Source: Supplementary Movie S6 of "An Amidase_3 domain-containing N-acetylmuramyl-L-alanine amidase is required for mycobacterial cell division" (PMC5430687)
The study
The authors delete the gene for Ami1, a peptidoglycan-cutting enzyme, in Mycobacterium smegmatis, and use time-lapse microscopy to compare growth and division of single cells of the mutant and the wild type.

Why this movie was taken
It is the wild-type (mc2 155) reference for the FtsZ experiments. Cells carry the essential division protein FtsZ fused to rsEGFP (green). They grow in a microfluidic device in flowing Middlebrook 7H9 medium, imaged with a 100x objective. The bacteria appear dark on a red background; the paper does not explain the red, which is probably the transmitted-light image in false colour. Single panel; the printed clock is in hours:minutes, from 00:00 to 16:00 over 65 frames, so about 15 min per frame. Scale bar 5 µm. The wild-type genotype comes from the caption and file order; no label in the frames confirms it.

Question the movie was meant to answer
Where and when does FtsZ appear in cells as they grow, how does its pattern change over time, and how does that relate to cell division?

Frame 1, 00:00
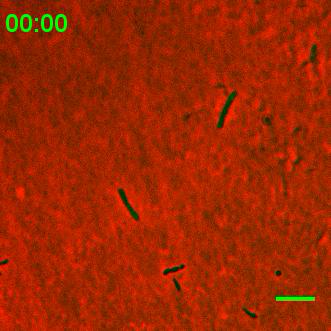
Mycobacterium smegmatis is a rod that builds new wall at its poles rather than along its sides. To divide, it must therefore build a crosswall somewhere within older, non-growing wall. FtsZ, a tubulin-like GTPase, marks that place: its subunits polymerise under the membrane into a Z-ring, which recruits the enzymes that make septal peptidoglycan. Known work shows that mycobacteria lack an obvious Min system, and that their daughters often differ in size and snap apart into a V once hydrolases have weakened the wall at the septum. Ami1 is one such wall-cutting enzyme, and this presumed wild-type strain shows the FtsZ cycle when it is present. FtsZ-rsEGFP should report when the ring forms, where it sits and when it comes apart.

At the start, the cells are sparse and separate, so individual lineages can be followed. The two clearest rods are about 4.5 and 5 µm long, gently curved and without an evident constriction; several shorter bodies lie nearby, and their viability cannot be judged yet. FtsZ gives only a weak, fairly even signal along the two rods, with no distinct band. Most of it is probably dispersed before ring assembly, although a faint ring could go undetected at this display contrast.

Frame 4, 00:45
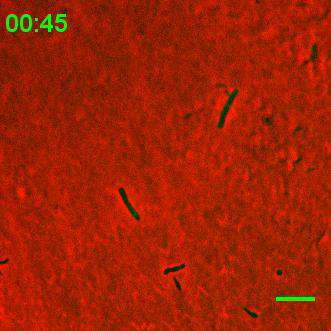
The rods are probably still adjusting to the device and its fresh medium, because they add wall only slowly and show no sign of preparing to divide. The longer rod extends from about 5 to 5.3 µm in 45 minutes, and the other gains perhaps 0.1 µm, near the limit of measurement. *M. smegmatis* growing well doubles in roughly three hours, which would add close to 20% in this time, so a lag after loading is the likely explanation. The gain is too small, given a slight drift of the whole field, to tell which pole is contributing more.

FtsZ stays diffuse along both rods, with no lasting band and no constriction. Elongation therefore seems to begin without a detectable Z-ring, as expected if polar growth and septum assembly are run by separate machinery. The shorter bodies do not measurably lengthen; they may be lagging, dormant or dead.

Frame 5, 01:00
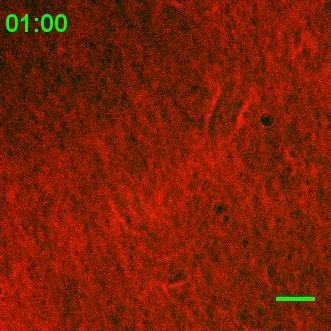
The bacteria probably went on as before, but this time point says nothing reliable about growth or FtsZ. All the rods lose their dark bodies at once, including the shorter ones that had shown no growth. Faint paired outlines still flank the longer rod's place, and weaker traces lie near the other rod and one of the short bodies. That fits a loss of focus; simultaneous lysis or washout would be an unlikely coincidence, and would not leave such matching outlines.

The missing FtsZ-rsEGFP signal should therefore not be read as FtsZ being degraded or dispersed, and a Z-ring could not be seen here even if one had formed. The lag suggested earlier is neither supported nor weakened. Cell length, FtsZ pattern and survival need to be judged again once the cells are back in focus.

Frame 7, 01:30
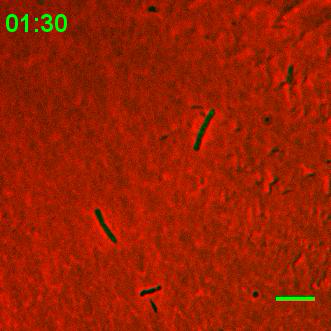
Both long rods are alive and still elongating slowly. Back in focus, their bodies are intact, which confirms that the earlier disappearance was optical, not lysis or washout. The longer rod is now about 5.5 to 5.6 µm and the other close to 5 µm, so each has added roughly 0.2 to 0.4 µm since 00:45. That is about 5 to 8% in 45 minutes, still well below the rate expected of well-fed *M. smegmatis*, so the lag after loading probably continues. The field has shifted as a whole, so growth cannot be assigned to one pole.

FtsZ-rsEGFP is visible along the longer rod and dimmer in the other. In the longer cell it is slightly patchy, a little stronger near one pole and toward the middle. These could be short-lived FtsZ assemblies, but with no sharp band or constriction a Z-ring cannot be claimed. The short bodies still show no clear growth.

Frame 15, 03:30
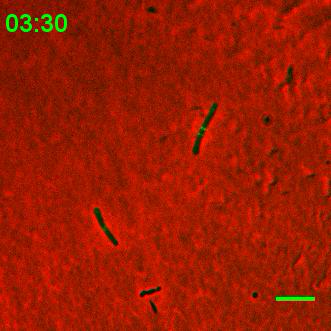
FtsZ is now gathering near midcell in both rods, so both have probably begun building a division site. In the longer rod a small, weak spot near 01:45 becomes a faint midcell band by about 02:30, joined by a second from 02:45. By 03:30 FtsZ-rsEGFP forms two cross-bands about 0.8 µm apart, one near the middle and one slightly toward a pole. They may be turns of a loose spiral (FtsZ spirals are known in mycobacteria) or competing assemblies not yet merged into one Z-ring. The other rod, only about 5.3 µm long, is just as far on: a patch at 02:15 sharpens into a narrow band at midcell by 03:00 to 03:15, then loosens again by 03:30. Early assemblies are evidently unstable. Neither cell outline is visibly constricted, so FtsZ accumulation comes before any visible narrowing.

Wall growth continues meanwhile. The longer rod goes from 5.6 to about 7 µm, a doubling time near 6 hours, while the other gains only about 10%. Against nearly stationary neighbours, the longer cell's poles advance about 0.8 and 0.5 µm, suggesting unequal bipolar growth, although sliding could contribute. The short bodies remain inactive.

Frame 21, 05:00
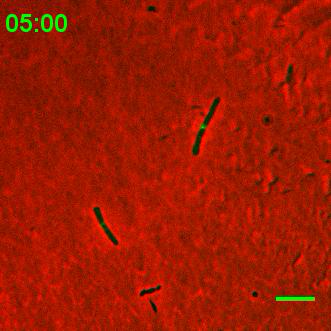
The longer rod has probably settled on one division site and begun to tighten its Z-ring there. The lower-intensity of its two FtsZ-rsEGFP bands fades by about 03:45 to 04:00, leaving a broad, bright band about 0.8 µm across, the full width of the cell. By 04:30 to 05:00 the band has shrunk to a spot only 0.4 to 0.5 µm across, as expected of a constricting ring, though the optical limit hides how far it has closed and the cell outline shows no clear pinch. The lost band may have merged with the survivor or disassembled and supplied it with subunits; frames 15 minutes apart cannot distinguish these. The ring lies about 48% of the way along the cell, close to the middle but not exactly there.

Polar growth continues beside the ring, taking this rod from 7 to about 7.9 µm, somewhat more slowly than before, so ring assembly does not halt elongation. The other rod barely lengthens. Its FtsZ stays a loose patch near midcell until 04:30, then re-forms as a weak band about 42% from one pole. Ring assembly there evidently needs little concurrent growth, and division would give unequal daughters if this site holds. The short bodies remain inactive.

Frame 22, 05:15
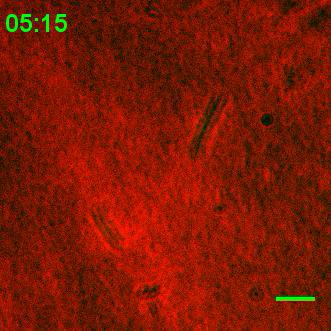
Both rods are still in place and have probably carried on with division, but this time point cannot show how far they have got. Their dark bodies are replaced by parallel fringes of about the same length and angle as each cell 15 minutes earlier, and the short bodies blur too, so this is another loss of focus, like that at 01:00.

The Z-rings should not be read as disassembled, even though neither FtsZ-rsEGFP band can be seen. The two rings were at different stages, one compact and bright and the other weak, so disassembly in both cells within the same 15 minutes would be an unlikely coincidence. Neither rod shows an obvious bend or V, which argues against a daughter pair having snapped apart, but a deepening constriction or a closed septum would be hidden. The possible pinch noted in the longer rod therefore remains untested.

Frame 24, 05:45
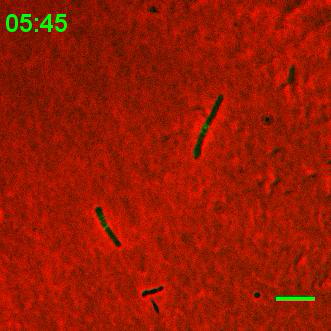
Both rods have kept their FtsZ assemblies and neither has divided, so the lost signal at 05:15 was indeed an effect of focus rather than ring disassembly. In the longer rod, FtsZ-rsEGFP is still concentrated about midway along the cell, but that band is dimmer than at 05:00 and a second, weaker one now lies about 0.9 µm to one side. The cell is back in sharp focus, so this is a real change: the compact ring is probably shedding FtsZ, some of which has reassembled close by. The body shows no deep constriction or bend. The cell is now about 8.6 µm long, so its poles probably kept growing while the ring persisted.

In the other rod, about 5.5 µm long, FtsZ forms a sharp narrow band almost at midcell, with weaker signal extending toward one pole. This corrects the earlier estimate of about 42%: the favoured site now predicts nearly equal daughters. FtsZ may have shifted between competing bands or turns of a loose spiral, much as it seemed to do earlier in the longer cell. The short bodies remain inactive.

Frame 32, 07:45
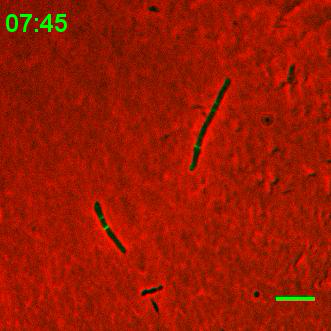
The longer rod has probably finished cytokinesis internally and begun the next division cycle before its daughters separate. Its midcell FtsZ-rsEGFP keeps fading from 05:45 and is gone by 06:30. New bands appear as it goes, one faintly at 06:15 and both by 06:30, one inside each prospective daughter, so released subunits were probably reused. By 07:45 one half has a narrow ring about 24% of the cell length from its pole. In the other half the assembly has crept poleward since 06:45 and is now two weaker bands, at about 27% and 35%. Without a membrane marker, an aborted midcell division cannot be excluded, though the earlier narrowing of the ring argues for closure. There is no V-snap yet, and the wall still holds the halves together.

Growth has accelerated, so the lag is over. This rod reaches about 12.4 µm (doubling time near 4 hours), its poles advancing about 2.3 and 1.6 µm.

The other rod, now about 7.3 µm, keeps a brighter ring near midcell. From 06:45 it also has a second band on one side, which has moved out to about 1.5 µm away. Its midcell ring stays put while both poles move outward, as polar growth predicts. The short bodies remain inactive.

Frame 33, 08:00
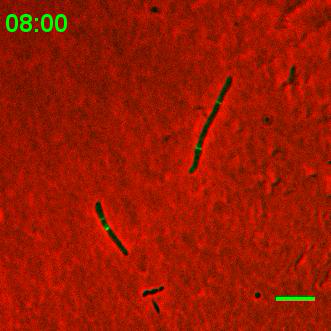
The longer rod has placed its two new Z-rings close to the midpoint of each prospective daughter, which strengthens the view that its halves are now running separate division cycles. In one half the pair of FtsZ-rsEGFP bands has resolved: the inner one fades and the outer one, about 27% of the cell length from the pole, sharpens where it already lay at 07:45. Since 06:45 the assembly in this half has moved about 1 µm toward the pole, while the opposite ring has stayed put at about 24%. FtsZ therefore seems to have changed place within the half, by handover between neighbouring assemblies or by condensation of a loose spiral; 15-minute sampling cannot separate these.

The poles keep growing, taking this rod to about 13 µm. No FtsZ has returned to midcell and no V-snap is visible, so the daughters remain attached. In the other rod, now about 7.5 µm, the midcell ring has brightened and shrunk from the full cell width at 07:30 (0.8 to 0.9 µm) to a spot about 0.5 µm across, so it is probably constricting. A weaker band persists to one side, and the rod has not divided. The short bodies remain inactive.

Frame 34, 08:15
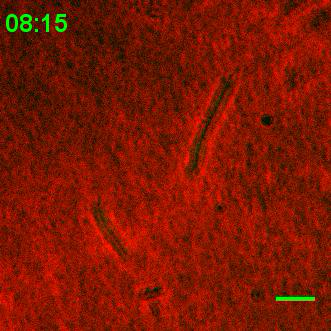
Both rods have probably carried on growing and dividing, but this time point says little about how far. Every body, including the inactive short ones, blurs at once into fringes, so this is another focus loss like those at 01:00 and 05:15, not lysis. The missing FtsZ-rsEGFP bands should not be read as disassembly: the rings in the two rods were at different stages at 08:00 and are unlikely to have come apart together within 15 minutes.

The outlines still carry one useful result. The longer rod keeps its smooth, gentle curve over roughly the same length, with no sharp kink at its middle, so its prospective daughters have probably not snapped into a V. The wall at the old midcell site therefore seems to be holding still, although a small gap or notch there would be hidden. The other rod also remains a single, gently curved outline. Growth and the positions of its rings cannot be judged.

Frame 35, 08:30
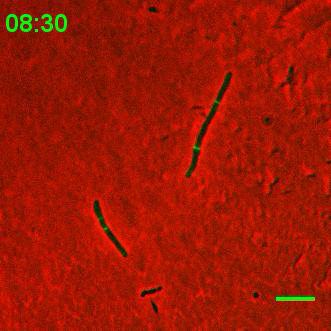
Both rods kept their Z-rings through the unreadable time point at 08:15 and are still heading toward division. In the longer rod, FtsZ-rsEGFP forms two narrow cross-bands, one in each prospective daughter, about 28% and 26% of the cell length from the poles. The site chosen at 08:00 has therefore held, which favours settled rings over another shift between competing assemblies.

The cell has lengthened from about 13 to 14 µm, yet the distance between the rings is still close to 6.5 µm. Nearly all the new wall therefore seems to lie poleward of the rings, as expected if the old poles grow while the wall around the former midcell adds little. If a septum has closed there, its new poles have probably not begun extending much. No gap or V-snap is visible, so the daughters remain joined.

The other rod, now about 7.9 µm, retains its bright ring at roughly 47%, with a weaker band beside it. The short bodies remain inactive.

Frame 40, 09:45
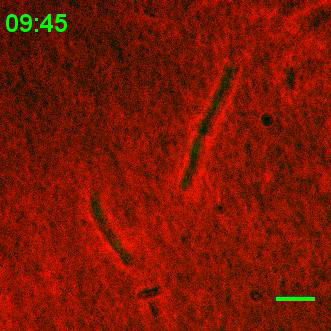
The longer rod has divided in two: its daughter cells are coming apart at the old midcell. A small kink there at 09:00 becomes a sideways step by 09:15 and 09:30, with the new poles apparently slipping past each other rather than opening into a wide V. This argues against the aborted division considered at 07:45. Visible separation comes about 2.5 hours after FtsZ left that site, so the slow step is probably septum completion and hydrolase cutting of the joining wall, the kind of work Ami1 may do.

The daughters' own cycles continue: one keeps a bright FtsZ-rsEGFP ring, while the other's ring weakens and fainter signal appears nearer its old pole.

The other rod repeats its neighbour's sequence. The weaker band beside its midcell ring disappears by 08:45, leaving a single compact spot about 0.4 µm across. That vanishes by 09:00, probably as the septum closes, and weak bands form in each half by 09:30, perhaps from reused subunits. It now grows from 7.9 to about 9.4 µm in an hour. Defocus at 09:45 hides both the rings and the step.

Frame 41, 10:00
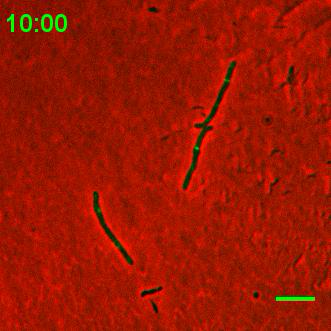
The daughters of the longer rod have separated further: their new poles have slid past one another and now turn aside in opposite directions, each projecting about 1 µm at the junction. The new poles may now be growing and, blocked by the sister, bending away, although turgor-driven snapping or debris lying across the junction could look similar. The sisters stay in contact, perhaps through remnants of shared wall.

FtsZ-rsEGFP is back in focus. One daughter keeps a compact ring near its middle. The other now has a distinct band only about 2.4 µm from its old pole, roughly a quarter of its length, replacing its weakened ring. If that site holds, division will be very unequal, but these sites have shifted before.

The other rod, about 10 µm long, has weak bands about a quarter and a third of its length from its poles. Its halves remain joined, consistent with the delay between FtsZ loss and separation seen in its neighbour. The short bodies remain inactive.

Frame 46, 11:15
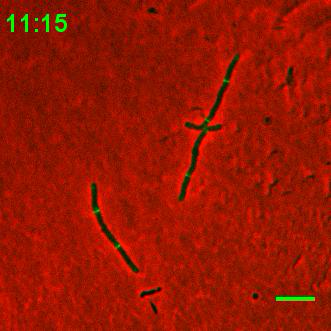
Both daughters of the longer rod are probably repeating their mother's cycle, each dividing internally before its halves come apart. In one, the middle ring fades between 10:15 and 10:45 while a band forms 3 µm from its old pole; any partner band may be hidden at the junction. Its sister keeps its band and gains a second beside the junction from 10:30. Each lies about a quarter of the cell length from an end, so the first is probably one of a pair, and the very unequal division suggested at 10:00 is now unlikely.

The new poles are growing: each arm lengthens by about 1.2 µm, similar to the sister's old-pole advance of about 1 µm. This rules out debris, and snapping alone would not give such steady extension.

The other rod reaches about 12.5 µm (doubling time near 4 hours), and its two FtsZ-rsEGFP bands sharpen into bright rings. Its poles move outward from them, but its halves remain joined. The short bodies remain inactive.

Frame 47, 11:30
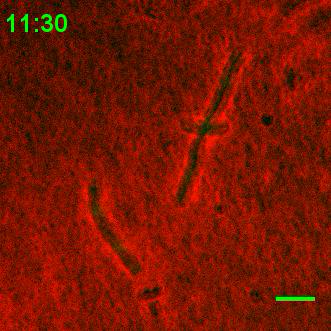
The rods have probably continued their cycles, but another loss of focus blurs every body, including the inactive short ones, so growth cannot be measured. In the undivided rod, the two Z-rings have probably persisted: FtsZ-rsEGFP is smeared and dim, but weak, broad signal remains close to both places where sharp rings lay at 11:15. Uniform dispersal of FtsZ would not leave signal at those two sites. The rings in the separated daughters cannot be judged.

The undivided rod is still one smooth curve, with no obvious step or kink at its old midcell. FtsZ left that site by 09:00, about 2.5 hours ago, which is roughly the delay its neighbour needed before its halves visibly parted. If the delay is similar here, wall cutting should be near completion and separation is due soon, although a small notch would be hidden now. The neighbour's daughters still touch at their junction, with both new-pole arms projecting sideways.

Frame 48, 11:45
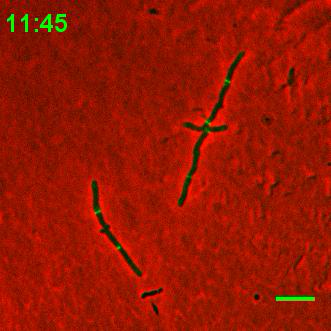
The undivided rod has now separated into two daughters: short stubs of about 0.5 µm project on opposite sides of its old midcell, as new poles slide past one another. The joining wall must have been cut between 11:15 and now; the smooth curve at 11:30 may have hidden an early step. Separation again comes roughly 2.5 hours after FtsZ left the site, so the delay looks reproducible in this strain and may reflect slow septum completion and hydrolysis.

Both Z-rings persisted through the defocus and sit at matching positions, about 60% of the way from each old pole toward the new pole. That offset fits faster old-pole growth while the new poles were still joined.

In the neighbouring pair, the new-pole arms reach about 2.5 to 3 µm and each daughter keeps an FtsZ-rsEGFP band toward its old pole. Signal beside the junction probably marks partner bands. One daughter has a small kink between its bands, possibly the start of its own separation. The short bodies remain inactive.

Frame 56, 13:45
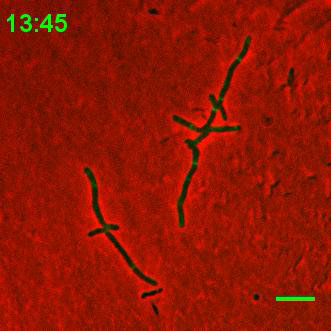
Division has reached another generation: both daughters of the first rod have parted at their own middles, leaving four linked cells. One opens by about 12:00 into a growing cross of new poles; the other follows around 12:45 with a sharp bend and a side stub. Their middle rings faded around 10:00 to 10:45, so the delay to visible separation is nearer two hours here. The 2.5 hours suggested earlier is therefore not fixed.

The next FtsZ cycle is already turning over inside these cells. Each outer ring of FtsZ-rsEGFP brightens, shrinks from about 0.7 to 0.8 µm across to 0.4 to 0.6 µm, then fades, one by 13:30 and the other by 13:45; junction signals from the inner cells go between about 13:00 and 13:45. This repeated narrowing is probably ring constriction as the septum closes. New weak bands appear from 13:00, before the last old rings are gone, so FtsZ is apparently handed from one site to the next.

The other pair's sisters are no longer synchronous: one ring narrows to a spot and is lost by 12:30, the other by about 13:45. Their new-pole stubs, 0.5 µm before, reach roughly 1.6 and 2.4 µm, confirming sustained new-pole growth after separation. The old poles also advance about 2 µm. The short bodies remain inactive.

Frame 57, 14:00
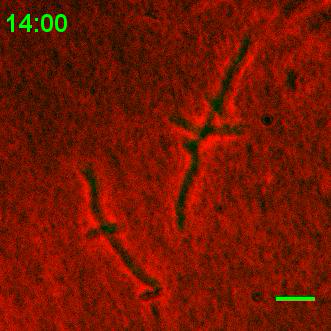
The cells have probably continued their cycles, but this time point adds little, because another loss of focus blurs every body, including the inactive short ones. The weak FtsZ-rsEGFP bands that had just appeared in the first rod's descendants can no longer be seen. That should not be read as disassembly, since young, dim rings would be the first to vanish in blur. Whether they mature into division sites must be judged later.

The arrangement of the cells does survive. The four descendants of the first rod still meet at the same three junctions, and the other rod's two daughters stay crossed at theirs, so none has lysed or drifted away, and no new V or kink is evident. At both crosses some new-pole arms look fainter than the cell bodies beside them. They may lie at a slightly different height, as if growing past or over a sister, but uneven blur could do the same. One old pole now seems to touch an inactive short body; its narrow gap may simply be blurred over.

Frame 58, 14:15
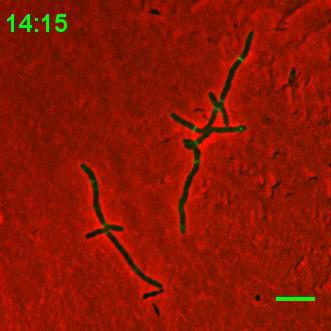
The four descendants of the first rod have carried the young FtsZ assemblies seen at 13:45 through the defocus, and some are becoming defined rings. In one outer cell FtsZ-rsEGFP forms a clear cross-band about 3.5 µm from the old pole, roughly a quarter of its length, and a second beside its inner junction, so each prospective half probably has its own ring. The other outer cell has a weaker band toward its new pole. The inner cells have bands beside both of those junctions, and a further band crosses a side arm of one of them. The outer cells lost their previous rings only by 13:45 and show no clear parting, so these new bands probably belong to halves still joined by wall. Signal near two pole tips is not evidence of division sites there.

In the other pair, weak bands lie on each side of the junction, and one sister has another, very faint, about 2.5 µm from its old pole, so both seem to be starting new rings.

All the new-pole arms are now equally sharp, which weakens the height difference suggested at 14:00. The nearby inactive body looks narrowly separate, so the apparent contact was probably blur.

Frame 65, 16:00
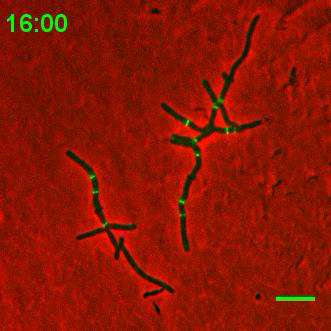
Two more mother cells have completed separation, and both cut at a site FtsZ had already left. One sister of the crossed pair forms side stubs by 14:45, now about 2 µm long, and one outer cell of the first rod's family does so by 15:30. Both follow FtsZ loss by roughly two hours. The latter already held the next band, confirming that FtsZ reassembles before the joined halves part. Small kinks in the remaining sister and the other outer cell may be the next separations.

FtsZ-rsEGFP has sharpened in most other compartments. The outer halves of those two kinked cells each carry two bright bands about 2 µm apart, one near the middle and one toward the prospective new pole. They are probably competing assemblies, as at 03:30, and may resolve into one. The outermost band of the parted outer cell vanishes by 16:00, through septum closure or abandonment.

Old poles advance about 1.5 to 2.6 µm, the crossed pair's new poles about 1.4 µm. The short bodies remain inactive.

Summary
*M. smegmatis* extends its wall at the poles and divides where FtsZ assembles beneath the membrane. Two growing rods began with diffuse FtsZ and a probable lag. In the longer rod, FtsZ appeared weakly near midcell around 01:45, passed through a two-band stage (02:45–03:30) and became one full-width band at 04:00 that shrank to a compact spot by 04:30–05:00. It left midcell by 06:30, as new bands gathered in both halves (06:15–06:30) while those halves were still joined. The daughters visibly parted at 09:00–09:30, and their new poles slid past one another and grew outward. The second rod started slowly but repeated this order: paired bands, narrowing from 07:45, FtsZ loss by 09:00, new bands by 09:30, separation by 11:45. Further separations from about 12:00 left two linked families of roughly eight cells by 16:00. FtsZ probably leaves as the septum closes, and wall hydrolysis then frees the daughters. Septum closure was not labelled, and the movie does not test Ami1's contribution.

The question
Partly, and fairly clearly for the order of events. FtsZ is first diffuse (00:00–01:30), then gathers near midcell without visible narrowing (01:45–03:30), often as two bands that become one. The band then shrinks across the cell from about 0.8 to 0.4–0.5 µm (04:00–05:00 in the first rod, 07:30–08:45 in the second, and again around 11:15–13:15), which is probably ring constriction. It vanishes, and new rings form near the middle of each half (first seen 06:15–06:30, sharp by 08:30). Visible separation follows about 2–2.75 hours after FtsZ leaves (09:00–09:30 and 11:45; later divisions, 12:00–15:30). The next FtsZ cycle therefore begins before the daughters part. The movie leaves open exactly when rings assemble and septa close: it has 15-minute sampling, no membrane marker, few lineages and repeated focus losses (including 01:00, 08:15 and 11:30).

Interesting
1. Side arms arise at old division sites, where sister cells stay in contact and their new poles grow outward. The resulting crosses resemble branches but come from division. I am confident of this for the crosses whose formation was followed (09:45–13:45). The study's wild-type movie without an FtsZ label (Movie S1) shows similar arms, so the fusion need not be their cause. A membrane dye and pulse-labelled wall would distinguish them from true lateral branches and show what holds sisters together.

2. Paired FtsZ bands that become one look like a regular stage. They appear at 02:45–03:30 in the first rod, at 06:45–08:30 in the second and at 07:45 in one half of the first, and two cell halves carry bands about 2 µm apart at 16:00. The authors' legend describes two rings that coalesce at the future septum; competition and loose spirals are alternatives, because merging cannot be told from loss of one band at 15-minute sampling. Similar pairs occur in the mutant's FtsZ movie (Movie S7), but the fusion itself could promote extra assemblies; confidence is moderate. Faster three-dimensional imaging with a nucleoid marker and a second division protein would help.

3. Ring assembly may be only loosely coupled to growth. The second rod formed a midcell band by 03:00 after lengthening by only about 15%, and it took until 07:45 to settle and tighten, while its neighbour had grown by more than half by the time its ring was compact at 05:00. With two cells this is tentative; a nutrient shift with many tracked cells and a DNA replication marker would test it.

